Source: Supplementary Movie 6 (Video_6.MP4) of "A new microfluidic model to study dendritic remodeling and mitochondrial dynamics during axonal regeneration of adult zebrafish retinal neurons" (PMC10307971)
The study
The authors culture retinal neurons from adult zebrafish in two-compartment microfluidic devices. Cell bodies and short neurites sit in a somatodendritic compartment; axons can pass through 450 µm microgrooves into an axonal compartment, where they are cut by vacuum suction. Live imaging follows the neurons afterwards.

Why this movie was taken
To test whether single neurons can be followed in a dense culture. Cells from gap43:GFP fish (GFP in outgrowing retinal ganglion cells) were mixed 1:25 with unlabelled wild-type cells. The optic nerve was crushed two days before culture. Confocal imaging, shown in greyscale, began immediately after axotomy on day 3 in vitro (DIV 3). The caption gives 10 min intervals over 2 h, but also says 0-8 h post injury; no clock or scale bar is visible in the supplied frames. The file opens on a wide view (cell bodies left; the region right of the vertical edge is presumably the microgrooves) and ends on a close-up. The yellow arrowhead is not explained. Short processes are called 'dendrite-like'; markers could not confirm their identity.

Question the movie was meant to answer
What, if anything, happens to the short neurites and the axon of individual labelled neurons after axotomy?

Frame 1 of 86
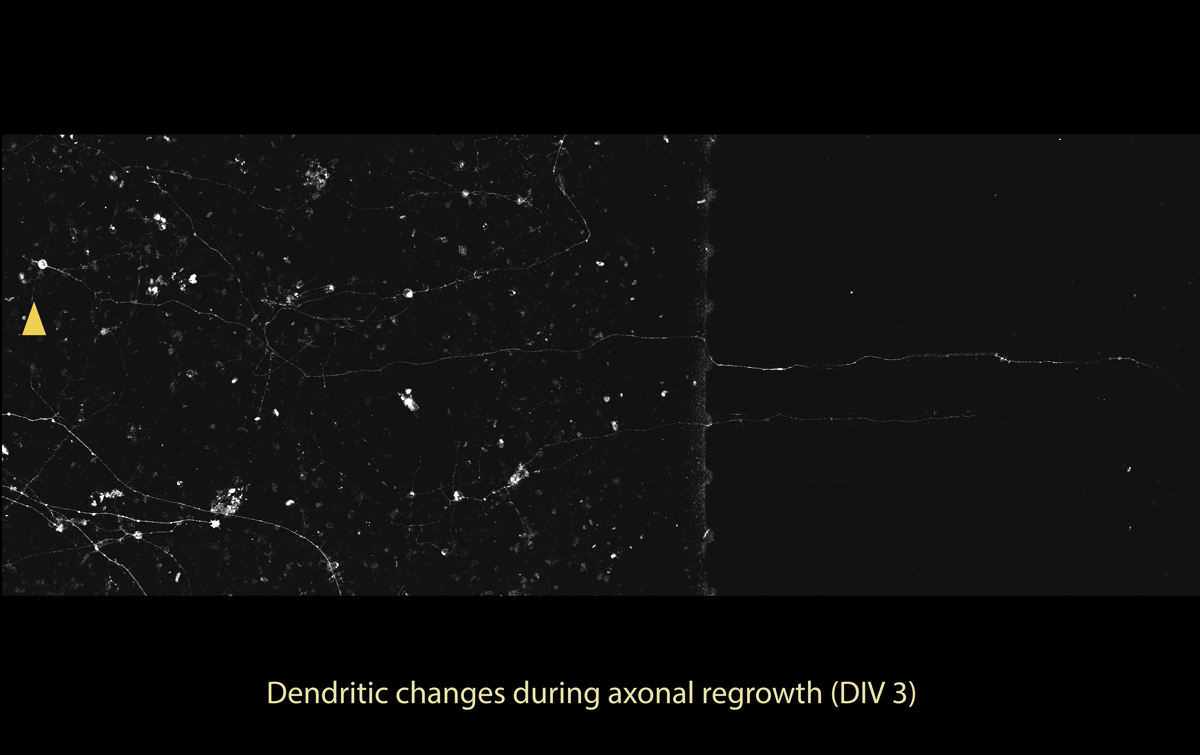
Adult zebrafish retinal ganglion cells, unlike those of mammals, can regrow a cut axon. These were primed by optic nerve crush two days before culture, which is known to switch on growth genes such as gap43. GFP here reports that growth programme and fills the cell; because labelled cells are diluted among unlabelled ones, single neurons can be traced. Normally the soma supplies membrane, organelles and cytoskeletal proteins to the axon by transport along microtubules, while a growth cone extends the tip. The microgrooves let the distal axon be cut while leaving the soma and short neurites untouched, so the experiment asks whether a distant injury changes those neurites as well as the axon.

At the start, a bright, rounded soma near the arrowhead sends out a long axon that can be followed through one knot of crossing neurites and, probably as the same process, along a whole groove. It is continuous but unevenly bright, and its solid part ends just beyond the groove exit, where suction would have cut it. A faint dotted trail continues from there, most likely the fragmenting distal remnant of an axon. A second, fainter axon, which comes from a cell group nearer the grooves, ends partway along its groove in a small splayed tip. That lies well short of the cut site, so it is more likely a growth cone than a cut end. Within the grooves both axons look intact; one frame cannot show whether they are retracting or regrowing. The soma's short neurites are barely resolved at this scale.

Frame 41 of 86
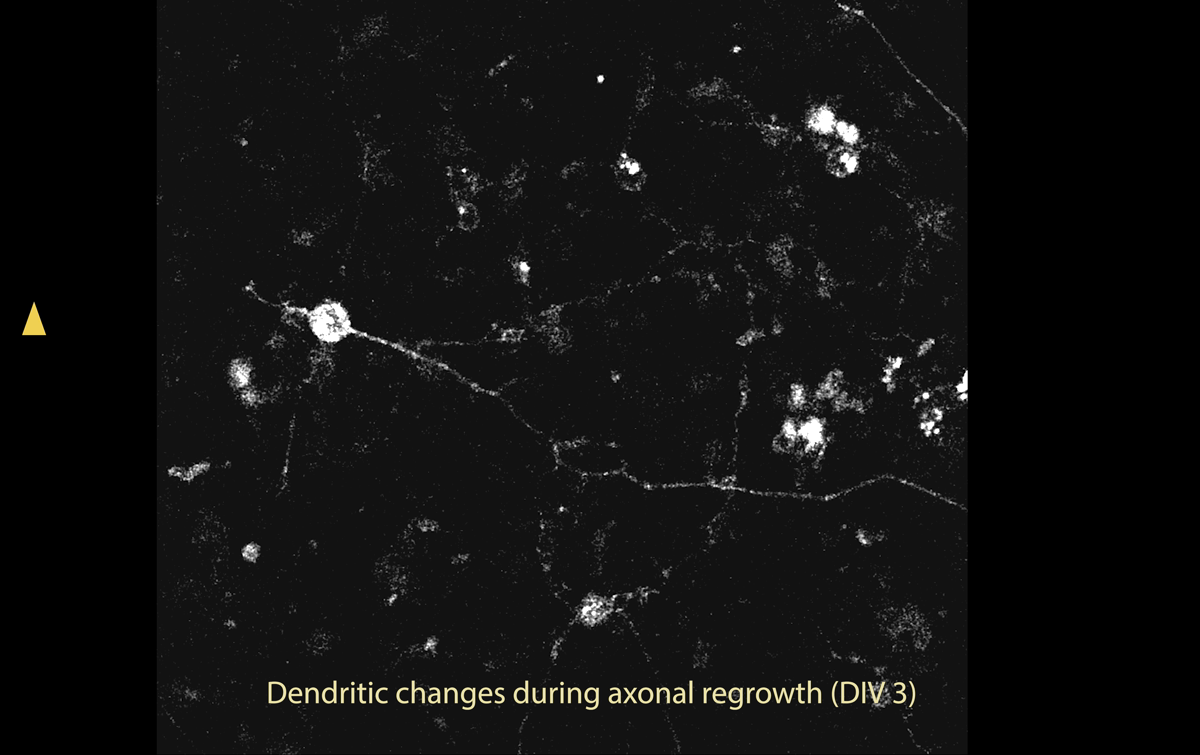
The cut axon is regrowing. In the wide view, which steps through six time points before the close-up, the axon that probably belongs to the arrowheaded neuron carries a compact, sometimes splayed growth cone out of its groove into the axonal compartment, where it turns sideways. Taking the groove as 450 µm, the tip adds roughly 90 µm in five steps, slowly at first (about 10 and 6 µm) and then in steps of about 36, 20 and 16 µm. That is near 100 µm per hour if the steps are 10 min apart, or about 45 if they fill 2 h. The dotted remnant beyond the old end stays behind, so the tip is leaving the degenerating path rather than refilling it. The shaft in the groove stays unbroken. The fainter axon's tip also advances in the next groove, then fades from view, by retraction or loss of focus.

Near the soma, the axon becomes bent and the short, dendrite-like neurite changes shape over the same steps; in the last two it carries a side prong of about 11 µm that the first lacked.

The close-up then returns to the first time point: its shapes match the opening wide view. Here the neuron is polarised, with one tapering axon that runs straight from the soma and a short neurite ending in a compact bright tip, possibly a growth cone. Several side protrusions stand on the axon: small spurs at a sharp kink, a short side process nearer the soma, and a fine line leaving the shaft closer still. Granular bright clusters elsewhere are probably dying cells or debris.

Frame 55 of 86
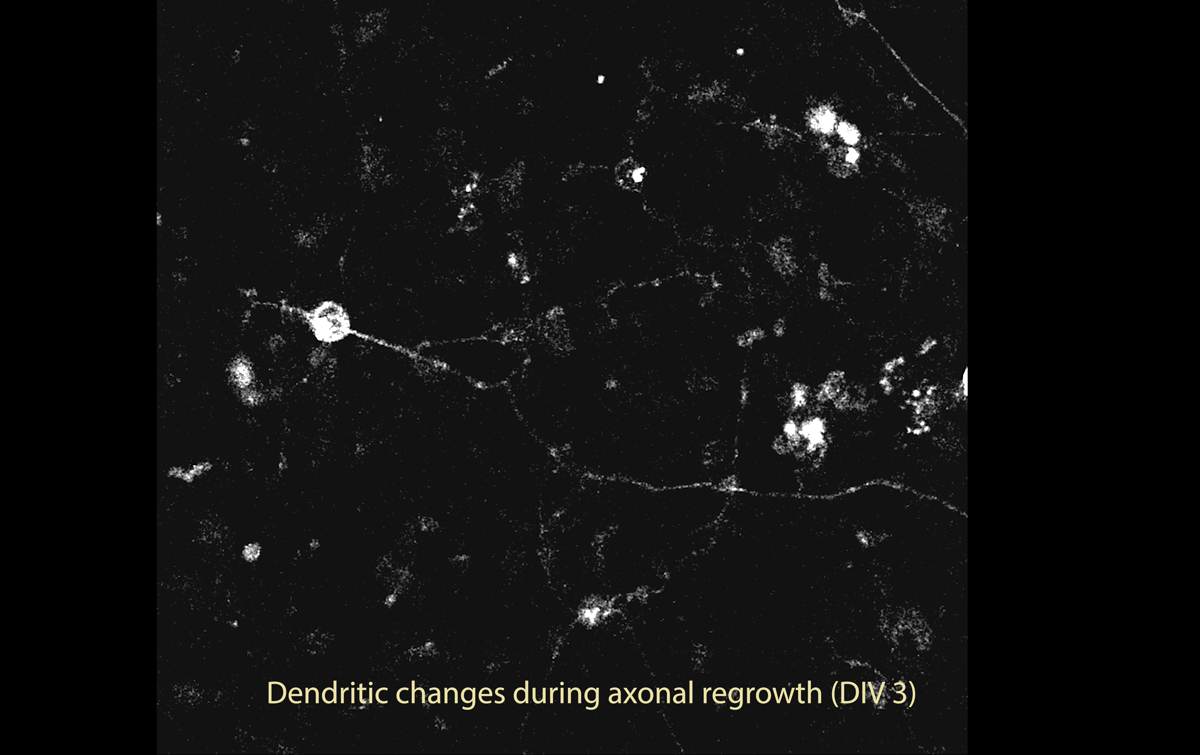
The injured neuron is remodelling its short neurite and axon shaft while keeping its overall polarity. This is the sequence's second time point, when the axon tip in the wide view had advanced only about 10 µm. The dendrite-like neurite, which ended in one compact tip, now splits into two prongs, the new one about 4 µm long, with little net gain in reach. That fits a growth cone exploring or starting to branch, probably through actin-driven protrusion that microtubules may or may not stabilise.

The axon has lost most of the small spurs at its sharp kink, so those were probably transient protrusions. Between that kink and the soma, the short side process has lengthened from about 6 to about 10 µm, curving toward a neighbouring neurite, and the shaft now turns sharply at its base. A young collateral pulling on the shaft would look like this, though the pull is a guess. Closer to the soma, the fine line leaving the shaft was already there and has not lengthened; it could be an older collateral or another cell's neurite.

The axon beyond remains traceable to the edge, with no dieback. Its dimmer middle stretch and the darker soma interior could reflect focus. Without an uninjured control, axotomy cannot be named as the cause.

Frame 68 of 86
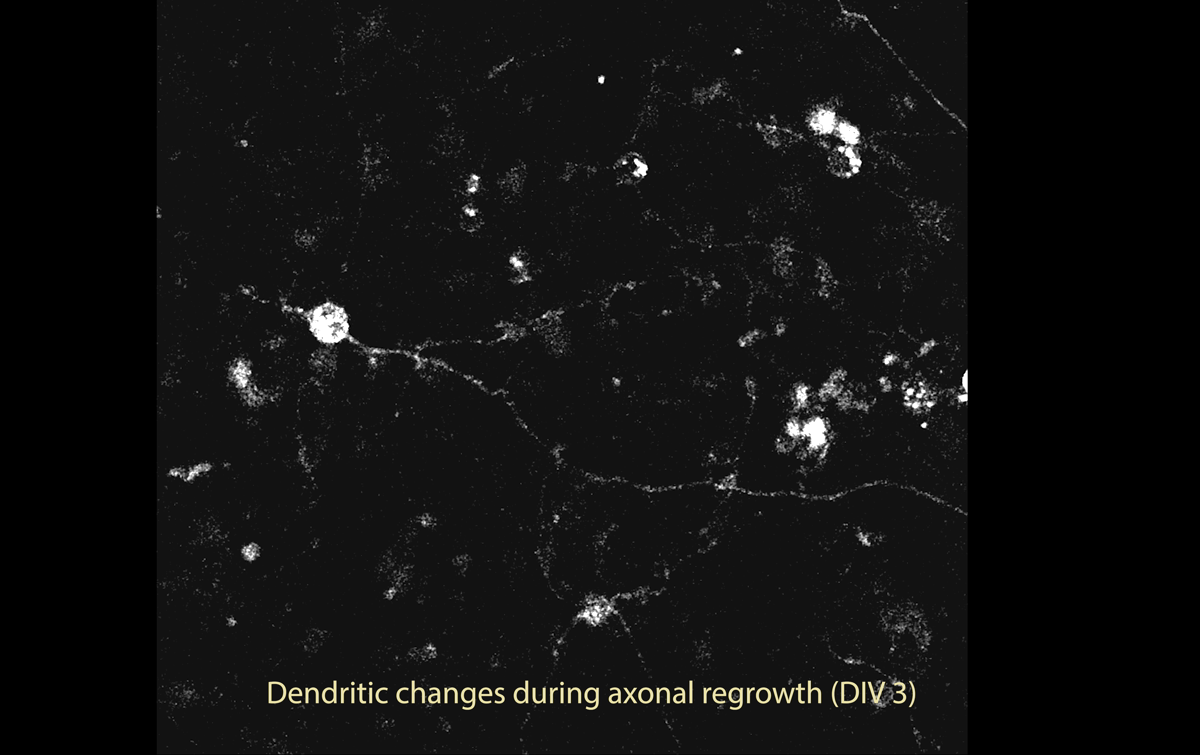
The injured neuron is taking back the young side process on its axon and bending the shaft nearer the soma. The process that had reached about 10 µm is now a stub of a few micrometres, so it was an exploratory protrusion rather than a stable branch. In other neurons such filopodia are mostly short-lived, and only some mature into branches (PMC4559444). The shaft at its base has begun to straighten, as expected if the process had been holding it, though only timing links the two.

Between the soma and the fine side line, the axon has been drawn sideways by roughly 3 µm, and a new spur points from the bend in the direction of the shift. The spur may have adhered to the substrate and pulled, probably through actomyosin. The fine side line itself lies on the opposite flank and has not lengthened; its far stretch is only easier to trace, perhaps through focus.

The dendrite-like neurite has lost its second prong and is again one thin, beaded process ending in a bright tip, with little net growth. The rest of the visible axon stays continuous, without dieback. Its distal tip is outside this close-up, but the matching wide view shows it barely advancing at this step.

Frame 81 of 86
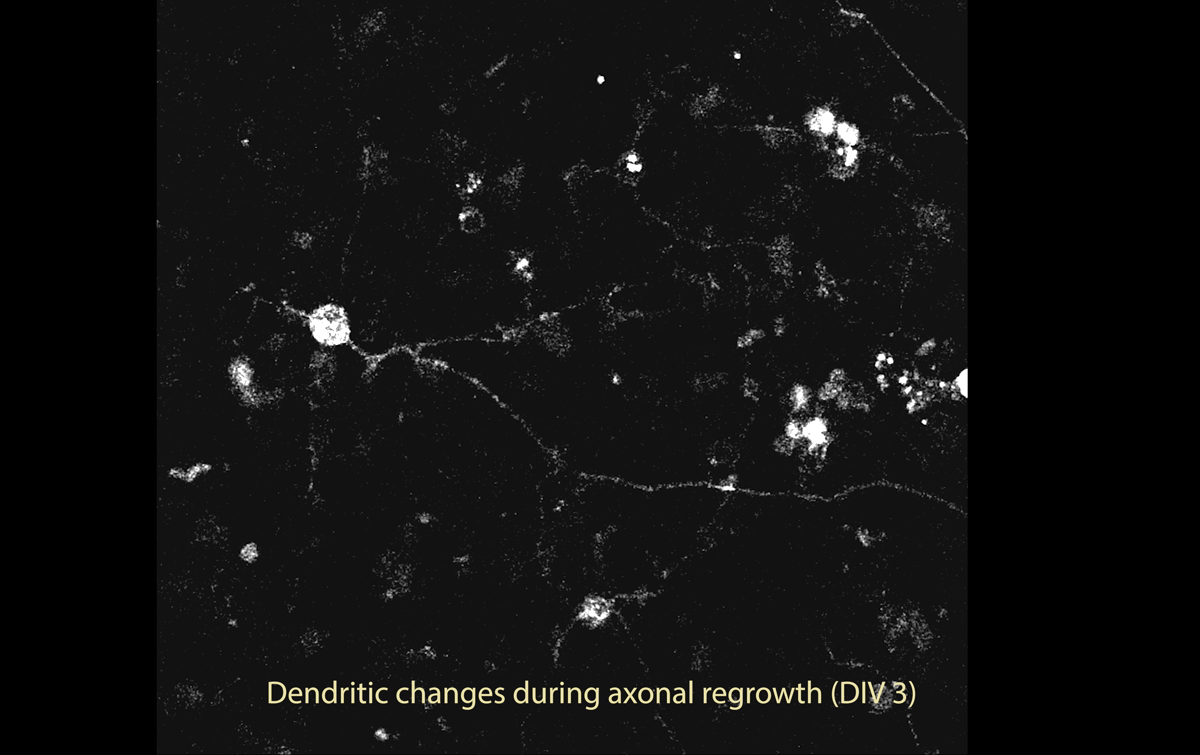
The injured neuron is reshaping both ends of its near-soma arbor at the step when its probable axon tip, in the matching wide view, made its largest advance, about 36 µm. The two could share a cause, but one cell and one coincidence cannot show it.

The proximal axon bends more sharply: its shaft lies roughly 4 to 5 µm from its first course, with a small spur at the point of the bend, while the stretch at the fine side line's junction has hardly moved. This favours a local pull through the spur over a pull by the side line, though uneven growth could also bend it. Farther out, the retracted side process has gone and the axon runs in a smooth curve where it had been kinked, so no lasting branch formed there. The fine side line keeps its length.

The dendrite-like neurite is forked again. A thin prong of about 7 µm leaves near its end, while the older tip persists as a bright spot, so this neurite is repeatedly testing a second direction rather than simply holding still. Its overall reach has changed little.

The axon beyond remains traceable without dieback. A spot where another process crosses it, already present, has become brighter and more compact, perhaps a varicosity or a contact. Elsewhere, a cluster of bright droplets keeps rearranging, consistent with a dying cell or debris inside a phagocyte.

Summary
Adult zebrafish retinal ganglion cells can regrow cut axons. Growth genes such as gap43 are switched on, the soma supplies material along microtubules, and actin-driven tips and side protrusions explore. Diluted gap43:GFP cells let one neuron's arbor be traced, here probably from soma to axon tip.

The wide view (frames 1–40) holds six time points. The axon that probably belongs to the arrowheaded neuron regrows from just beyond its groove exit into the axonal compartment, adding roughly 90 µm and turning sideways, while a dotted remnant stays behind. The close-up (frames 41–86) is not later: its four images match the first four wide time points. In it the neuron kept its soma, dominant axon and short neurite. The short neurite's tip went from compact to forked, back to single, and forked again. Spurs at the axon kink disappeared, a side process on the shaft grew to about 10 µm and was withdrawn, and the proximal shaft bent. A finer side line was present from the start and did not lengthen.

Absolute hours cannot be assigned. Six time points at 10 min span 50 min, which fits neither the caption's 2 h nor its 8 h.

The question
The movie answers largely, for one neuron. After axotomy its probable axon regrows, in steps of about 10, 6, 36, 20 and 16 µm, with no dieback of the shaft. Over the same steps the short neurite was neither lost nor clearly withdrawn; it kept its reach but repeatedly forked at the tip, and in the last two wide time points (frames 28–40) the side prong was about 11 µm long. So axon regrowth and short-neurite remodelling run side by side here.

What stays open is cause. Ownership of the axon passes through one knot of crossing neurites. With one neuron, no uninjured control and no pre-injury view, the neurite changes cannot be attributed to axotomy or to regrowth. Whether the short neurite is a true dendrite is also unknown. The frames do support following single neurons in a dense culture.

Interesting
First, the proximal axon was drawn about 4 to 5 µm sideways (68, 81) with a spur pointing the way it moved, and a kink farther out smoothed as the side process at its base withdrew. Small adherent protrusions may pull the shaft through actomyosin. The shape changes are certain, the cause a guess. Laser-cutting a spur, or inhibiting myosin II with blebbistatin, would test it.

Second, the axon's largest advance (wide frames 15 to 21) came at the step when the proximal bend peaked and the short neurite forked again (68 to 81). Shared supply or signalling could link them, or chance. My confidence is low. Following many sparsely labelled neurons, cut and uncut, at shorter intervals would show whether tip spurts and neurite changes coincide.

Third, a thin process below the soma lay in a different place in frames 68 and 81 than in 41, and by 81 ran more directly toward the soma. It might be a second, mobile neurite of this neuron, or another cell's. The movement is moderately sure, its ownership unsure. Multicolour sparse labelling and matched uninjured cultures would show ownership and whether injury changes its motility.

